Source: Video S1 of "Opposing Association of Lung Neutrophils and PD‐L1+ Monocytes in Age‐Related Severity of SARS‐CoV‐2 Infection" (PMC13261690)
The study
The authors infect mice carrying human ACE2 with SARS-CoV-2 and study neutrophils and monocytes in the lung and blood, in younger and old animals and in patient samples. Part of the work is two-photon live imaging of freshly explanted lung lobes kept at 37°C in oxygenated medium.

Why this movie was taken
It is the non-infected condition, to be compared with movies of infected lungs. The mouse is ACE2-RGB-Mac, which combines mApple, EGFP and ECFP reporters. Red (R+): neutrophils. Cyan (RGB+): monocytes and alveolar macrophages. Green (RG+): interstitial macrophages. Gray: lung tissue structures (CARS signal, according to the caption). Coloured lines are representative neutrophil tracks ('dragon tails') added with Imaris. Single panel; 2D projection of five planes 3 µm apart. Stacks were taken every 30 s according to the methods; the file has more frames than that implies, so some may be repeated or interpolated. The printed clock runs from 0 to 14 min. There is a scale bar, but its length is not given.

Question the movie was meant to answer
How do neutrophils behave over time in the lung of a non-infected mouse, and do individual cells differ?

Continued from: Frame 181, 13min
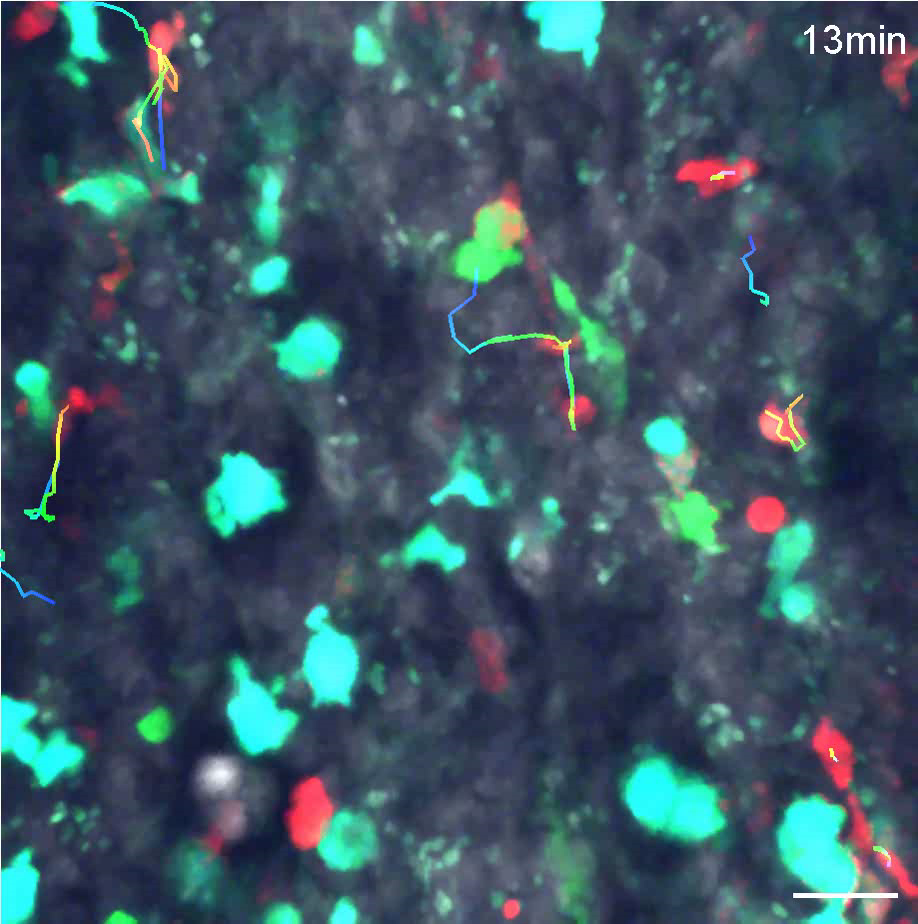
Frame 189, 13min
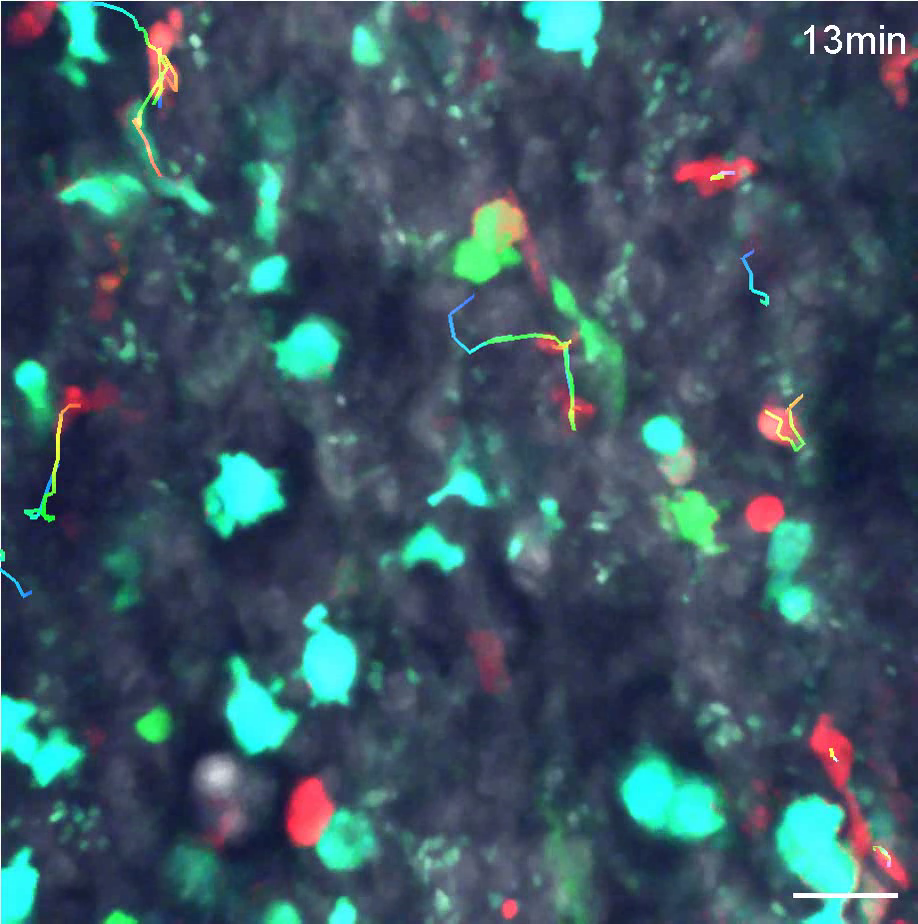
Cells again reverse or redirect their probes in a single imaging step. The pale mixed-reporter cell withdraws its wedge from the spiky macrophage and rounds up beside its oval neighbour, so my reading that it was squeezing onward now looks wrong; this was another failed probe. At the upper left, the mixed-reporter cell that passed the stalled neutrophil does advance: its lobe beyond the stellate triple-reporter cell draws out into a slanting rod, and a faint strand still trails back toward the neutrophil. Its strong EGFP and ECFP there fit a monocyte stretched along a narrow path.

The mApple strand leading from the rounded interstitial macrophage toward the elongated one thickens and brightens. This supports a neutrophil stretched behind them and feeding cytoplasm along a narrow route, although rising into the planes would look similar. The lower neutrophil beside the elongated macrophage changes from round to irregularly lobed, and the left neutrophil's sideways lobe brightens as its track bends that way. The lower-right chain thins at its junction without clearly separating. The compact neutrophil near the spiky macrophage and the round ones hold position.

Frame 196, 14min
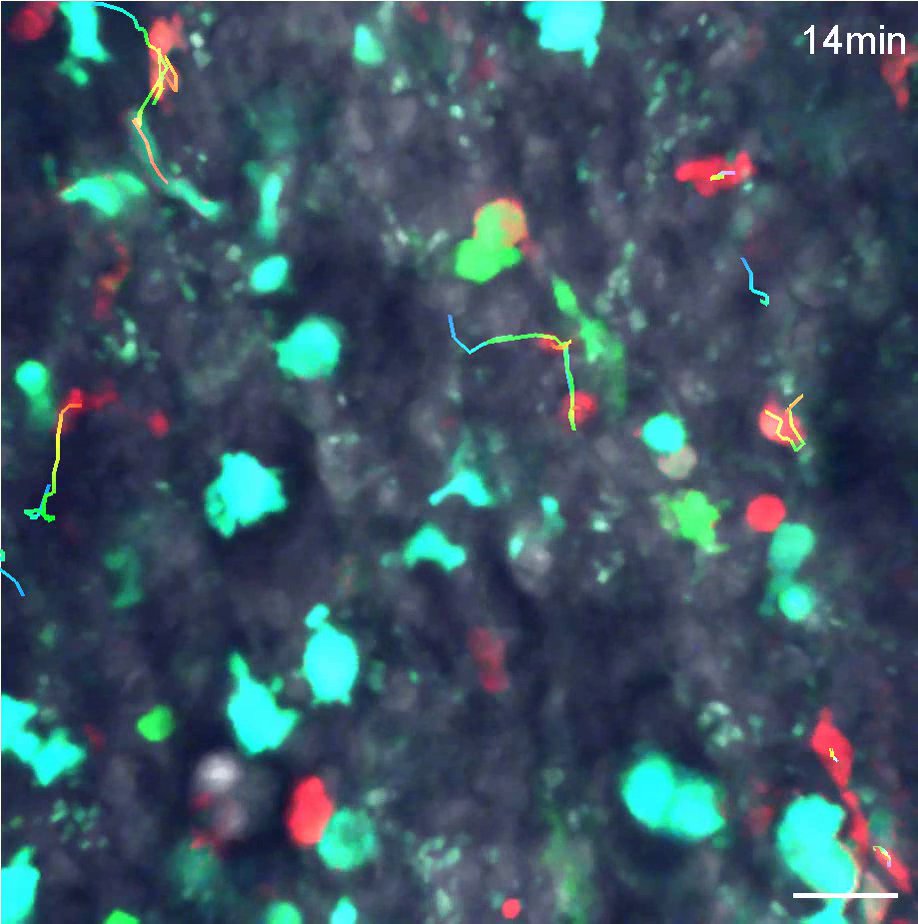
Neutrophils again pull back or redirect probes in a single imaging step. The mApple strand between the rounded and elongated interstitial macrophages collapses to a small stub beside the rounded one. My suggestion that it was feeding cytoplasm forward now looks unlikely; this was probably another failed probe, unless it left the planes. Below, the lobed neutrophil beside the elongated macrophage draws in its projections and becomes compact, consistent with cortical contraction.

The left neutrophil's sideways lobe narrows into an arm while a separate mApple spot appears beyond its tip. This could be one cell stretched through a narrow passage with its middle out of plane, or a second neutrophil rising into view.

The slanting mixed-reporter cell edges further along its axis, its strand still trailing past the stellate triple-reporter cell, whereas the pale mixed-reporter cell stays rounded. Two possible monocytes therefore differ as clearly as the neutrophils do. Round neutrophils have remained fixed throughout, so the uninfected lung holds both stationary and intermittently motile neutrophils, without clustering.

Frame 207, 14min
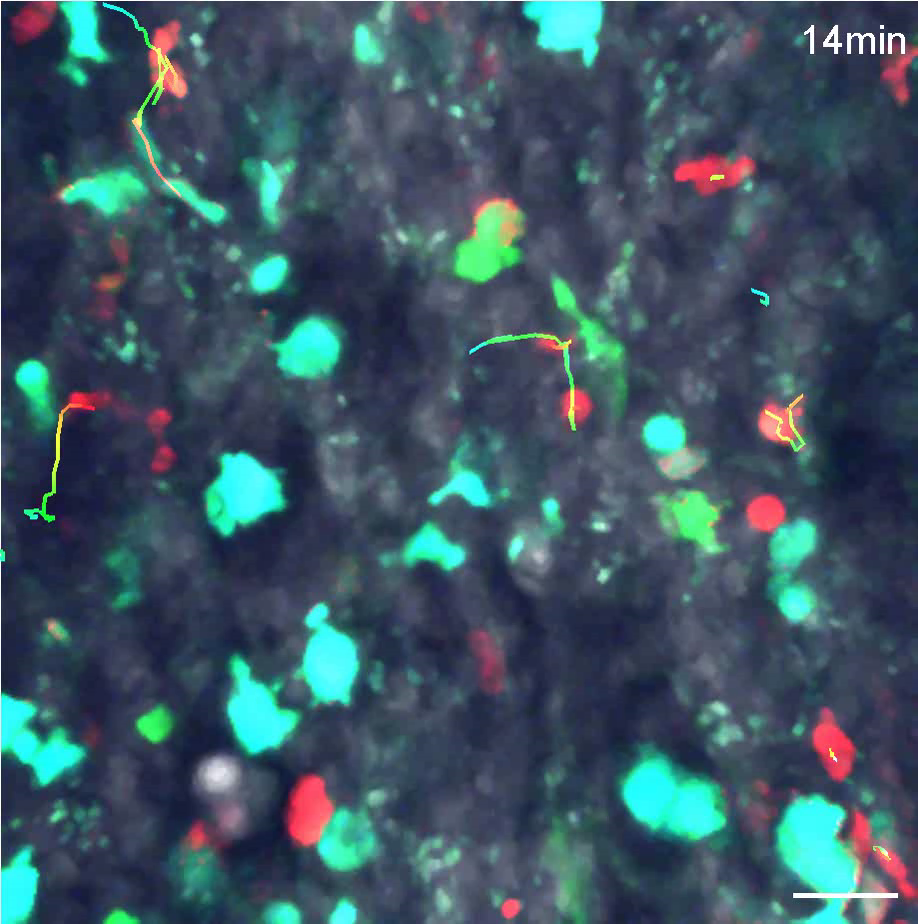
Neutrophils again split between probing and retracting in this single imaging step. On the left, the separate mApple spot becomes two lobes joined by a thin neck, extending away from the neighbouring arm's line. Their faint link to that arm stays too dim to show whether this is one stretched neutrophil or a second one squeezing through a tight turn.

At the lower right, the upper neutrophil withdraws its tail and rounds up, reopening the gap. This favours separate cells that had briefly touched, though a thin bridge could still lie out of plane. The mApple beside the rounded interstitial macrophage now forms a rim along its far edge, possibly a neutrophil draped around it. At the upper left, the rounded oval shows again beside the mApple body ahead of it, again fitting two neutrophils.

The slanting mixed-reporter cell edges further along its axis. The track over it leads back along its own path to the field edge, so at least one of the drawn tracks follows a possible monocyte rather than a neutrophil. A nearby triple-reporter cell forks at one end. The pale mixed-reporter cell flattens in place. Round neutrophils remain fixed.

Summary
In this uninfected explanted lung, scattered neutrophils share the tissue with largely stationary macrophages. Neutrophils alternate between holding position, probing and crawling, probably through actin-driven protrusion and myosin-driven rear contraction. Stable neighbours argue against tissue drift, and no common heading or clustering appears.

From 0 to 2 min, some neutrophils reshape while round ones stay fixed. One crawls about one scale bar between 2 and 3 min, or about 2.3 from 1 min if its track is right, then stalls; a second neutrophil probably overlaps it later. From 5 to 8 min, another bends and advances in bursts toward the elongated interstitial macrophage. On the left, neutrophil mApple moves about one scale bar by 4 min, almost vanishes at 5–6 min, tests branches, then retraces the line by about 11 min. Near the spiky macrophage, a neutrophil extends a long arm at 10–11 min and withdraws it by 13 min. To the end, failed probes predominate.

Large triple-reporter cells, probably alveolar macrophages, mainly reshape in place. Possible monocytes travel: one mixed-reporter cell enters at 4.5 min, passes the stalled neutrophil by about 9 min and stretches past a stellate neighbour by 14 min, its front covering about two and a half scale bars. In other explanted lungs, monocytes likewise patrol or probe while alveolar macrophages barely displace [PMC4521583]. Capillaries may guide travel, but vessels are unlabelled.

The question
Yes, individual neutrophils clearly differ, and single cells probably switch behaviour. The round neutrophil beside the spiky macrophage stays within about a twentieth of a scale bar throughout, as the kymograph confirms. The long upper-right cell reshapes its ends around a fixed body (0, 4, 8, 12 and 14 min). The upper-left migrator travels before about 3 min, then stalls and rocks. The left cell appears to go out and return (0, 4, 8 and 12 min).

The movie answers how neutrophils behave only partly. It shows one field for about 14 min, tracks are selected, some may join two cells and one follows a mixed-reporter cell, and the thin projection hides vertical movement. It cannot give the proportion in each state, or show what infection changes.

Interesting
1. The left neutrophil retraces its outward path (8–12 min). It may be confined to a capillary or follow a remembered or deposited cue. The mApple clearly returns along the same line; that it is the same cell is likely but not certain, because it almost disappeared in between. Labelling vessels with dextran or anti-CD31, and tracking in 3D, would test confinement.

2. Round neutrophils neither travel nor visibly polarise beside active ones. They could be quiescent, tightly retained or dying in the explant. Their immobility is very clear, their state unknown. A viability dye, intravascular Ly6G labelling and added chemoattractant would separate these.

3. A mixed-reporter cell, possibly a monocyte, runs opposite to the migrator's earlier heading, close beside its route, and crosses that route later (4.5–14 min). Different leukocytes may share a corridor, or simply pass at different depths. The passage is clear, the shared corridor is a low-confidence guess. Vessel labelling and monocyte-specific markers, comparing route overlap with randomised tracks, would test this.

